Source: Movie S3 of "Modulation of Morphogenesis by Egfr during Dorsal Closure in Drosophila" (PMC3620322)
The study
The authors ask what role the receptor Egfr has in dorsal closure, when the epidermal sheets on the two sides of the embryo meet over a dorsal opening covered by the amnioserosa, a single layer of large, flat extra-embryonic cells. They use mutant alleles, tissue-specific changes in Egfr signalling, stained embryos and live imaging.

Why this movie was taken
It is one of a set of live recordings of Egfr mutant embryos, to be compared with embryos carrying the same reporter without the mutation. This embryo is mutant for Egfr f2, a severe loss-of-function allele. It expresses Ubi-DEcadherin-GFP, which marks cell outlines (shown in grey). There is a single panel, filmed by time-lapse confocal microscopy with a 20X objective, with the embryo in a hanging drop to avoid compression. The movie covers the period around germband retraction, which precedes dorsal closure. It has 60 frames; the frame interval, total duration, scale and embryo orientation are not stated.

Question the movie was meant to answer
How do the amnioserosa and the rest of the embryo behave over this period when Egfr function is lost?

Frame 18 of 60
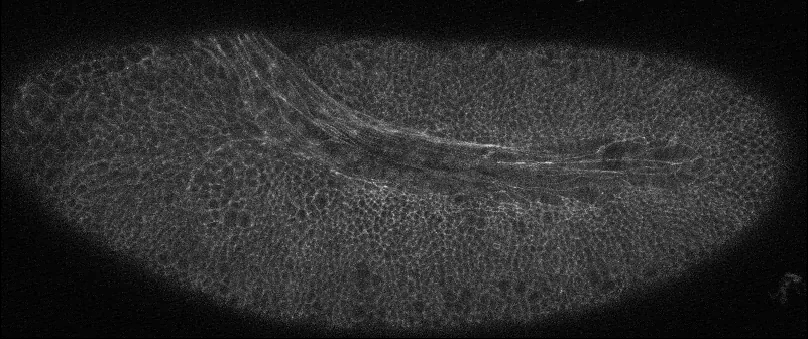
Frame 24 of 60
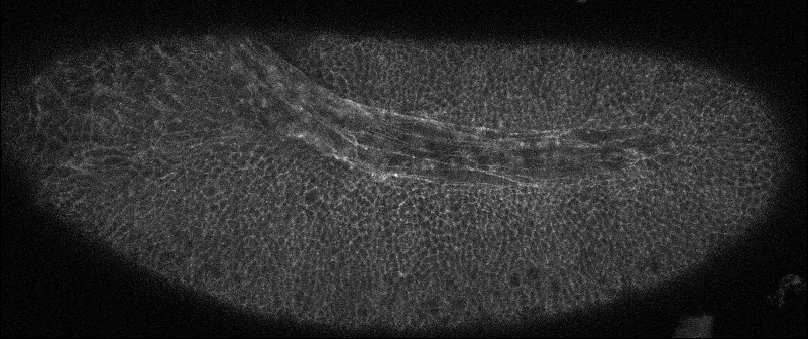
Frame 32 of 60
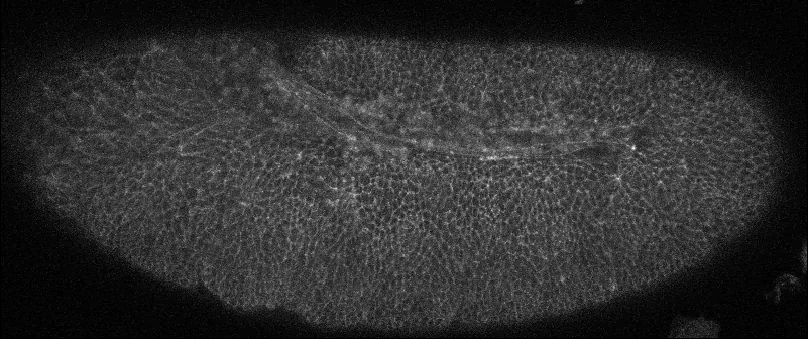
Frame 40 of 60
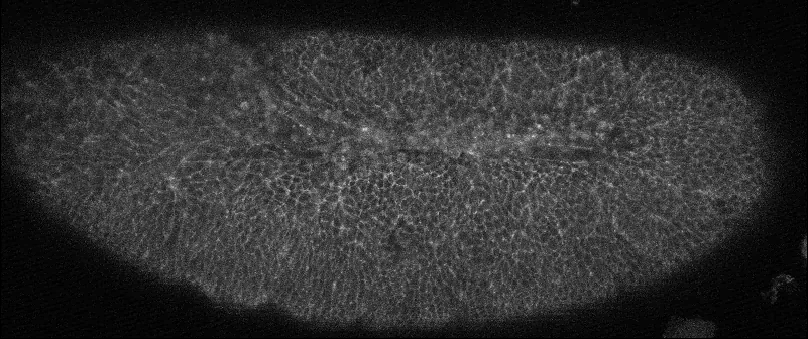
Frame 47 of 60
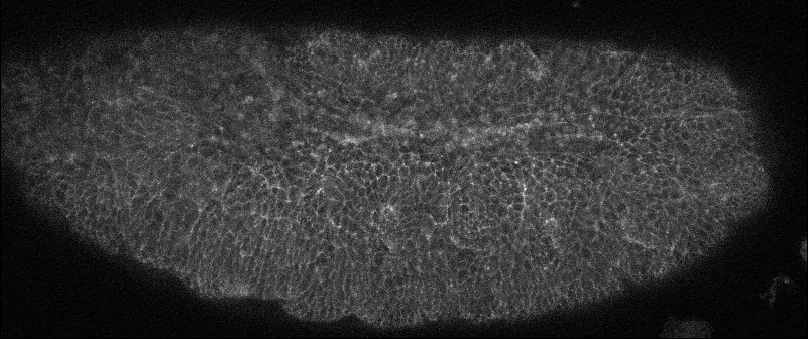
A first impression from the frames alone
A long straight junctional line shortens into one persistent DE-cadherin knot instead of simply fading. Seen: an unbroken bright line along the dorsal-arm border (frames 17-22) becomes a shorter bright segment (26-27) and then a compact bright spot (29). What looks like the same spot stays at nearly the same place to about frame 44, while the tissue around it turns hazy. Inference: the strips or their border cable may lose an anchor and contract or recoil into a remnant that concentrates DE-cadherin. That would be active collapse under tension rather than gradual junction loss or defocus, and the notes describe only haze replacing the line. Cell death, detachment from a neighbour or loss of yolk attachment could each release the tension.

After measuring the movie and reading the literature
Junction line tightens, then breaks, in dying tissue
In one Egfr mutant fly embryo, a bright line of cell junctions along the edge of the dying amnioserosa drew together for a few frames and then broke into specks and haze, but it did not gather into a single knot and a second mutant embryo showed breaking without the tightening.

What could not be tested comes first. There is no depth stack, myosin or death marker for this embryo, and at about 2.5 minutes per frame a fast recoil is invisible. The full claim, a line shrinking into one lasting knot, was met in 0 of 2 severe Egfr mutant movies.

The amnioserosa here is a narrow strip of stretched cells beside the germband. Its upper edge carries a bright DE-cadherin line. The line's bright length falls from 187 px to 96 px over frames 22-29, and its longest run drops from 78 to 24 px between frames 27 and 28. Part of the shortening is real. Texture along the line is compressed to about 0.64 of its length over frames 23-27, then stretches by 1.10 as it breaks, while neighbouring epidermis changes much less. Signal rises until frame 26 and falls after. This corrects my first version, which looked for inward motion only after frame 26.

Caution is needed. The embryo jumps by more than 20 px at frames 23-25, overlapping the contraction, although its strongest step comes after the main jump. The control also shortens slightly, and the second mutant, S4, shows no contraction before its line breaks up. So contraction stands at 1 of 2 mutant lines, break-up at 2 of 2.

The knot does not follow from the contraction. Frame 29 has two puncta, one already in place at frame 25. Signal is not conserved after the break. The spot dims at frames 32-34 and brightens beside an oblique epidermal line, so it may not be one object. It outlasts nearly all random-start tracks, but so does another spot. The intact control also has many junctional puncta.

The best reading is patchy junction break-up in dying tissue, with a brief shortening in this embryo. The source shows disintegration in this movie and caspase activity in mutant amnioserosa. Later work finds the amnioserosa first to lose continuity in EGFR mutants, and caspase-linked clearing of DE-cadherin is known. Normal amnioserosa at this stage is compressed and lacks junctional myosin, so rounding-up of dying cells is as good a cause as a pulling cable; neither is shown.

What is left as new is the order on one line: tighten, break, remnants. More mutant embryos with a myosin and death reporter would test it.

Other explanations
1. Active collapse under tension into a knot (about 10% for the full claim; about 30% that the brief contraction is actively pulled). FOR: compression to about 0.64 over f23-27, brightening to f26, re-expansion at the break. AGAINST: shortening stops before the break; two puncta, one there already at f25; no signal conserved afterwards; S4 scales are 0.98-1.10 for ten of eleven steps, i.e. no contraction (the other, 0.80, has correlation 0.44). Normal stage 10-11 amnioserosa lacks junctional myosin and is under compression. Seconds-scale recoil cannot be tested at about 2.5 min per frame.
2. Embryo rolling or depth change mimics contraction and break (about 20%). FOR: jumps at f23-25 overlap the contraction, and sideways patch motion on a slanted line is ambiguous, so only the along-line fits count. AGAINST: the strongest step, f25-26 (0.84), has epidermal scale 1.00; the f27-28 break has no jump; epidermal sharpness 6.99 to 6.71 while border falls 9.49 to 8.69; movies are projections.
3. The late spot (f35-44) is a different structure such as a furrow end or debris (about 40%; compatible with the main reading). FOR: dip and oblique line. AGAINST: near-continuous track.
4. Ordinary junctional puncta (contributes). FOR: control S2 has 59-93 peaks above 5 noise units from f9, against 19-38 here, on intact outlines.

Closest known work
Nearest: PMC3620322 (source, opened in part): this movie, amnioserosa disintegration with caspase activity. Left as new: only the order of events on one border line (tightening, break, remnants).
PMC10108703 (opened): amnioserosa is the first tissue to lose continuity in EGFR mutants; E-cadherin gaps in salivary gland placode; epithelial disintegration needs apoptosis. No line event in the passages read.
PMC2657781 (opened): caspase cleavage of Armadillo and clearing of DE-cadherin in apoptotic embryonic epithelium; DIAP1 mutants, fixed tissue.
PMC11234378 (opened): Bazooka loss gives amnioserosa junction loss near aggregates; normal tissue compressed, no junctional myosin. Different gene.
PMC6291457 (opened): amnioserosa junctions shorten during dorsal closure with junction removal, and stable junction gaps appear when myosin is reduced. Later stage, living tissue.
PMC3817131 (search summary only): amnioserosa junctions during elongation.

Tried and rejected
Rejected: single knot, signal conservation after the break, unique spot, bleaching (mean rises from 62-66 to 80), defocus as sole cause of the break. Withdrawn from my first version: 'no inward movement', which covered only f26-30. Convergence on 2-D patches was distrusted because a slanted line gives false sideways motion; along-line texture fits replaced it, with a synthetic 0.90 compression recovered as 0.90. Against my break-up reading: fixed local tracks show one or two remnants lasting about 15 frames. The control trace falls to its null level by f33-53, so it is no test of line survival at late times; S2 scales at f9-20 are 0.92-1.00, a mild shortening in normal tissue too. Not possible: z-depth, myosin, cell death, fast recoil.

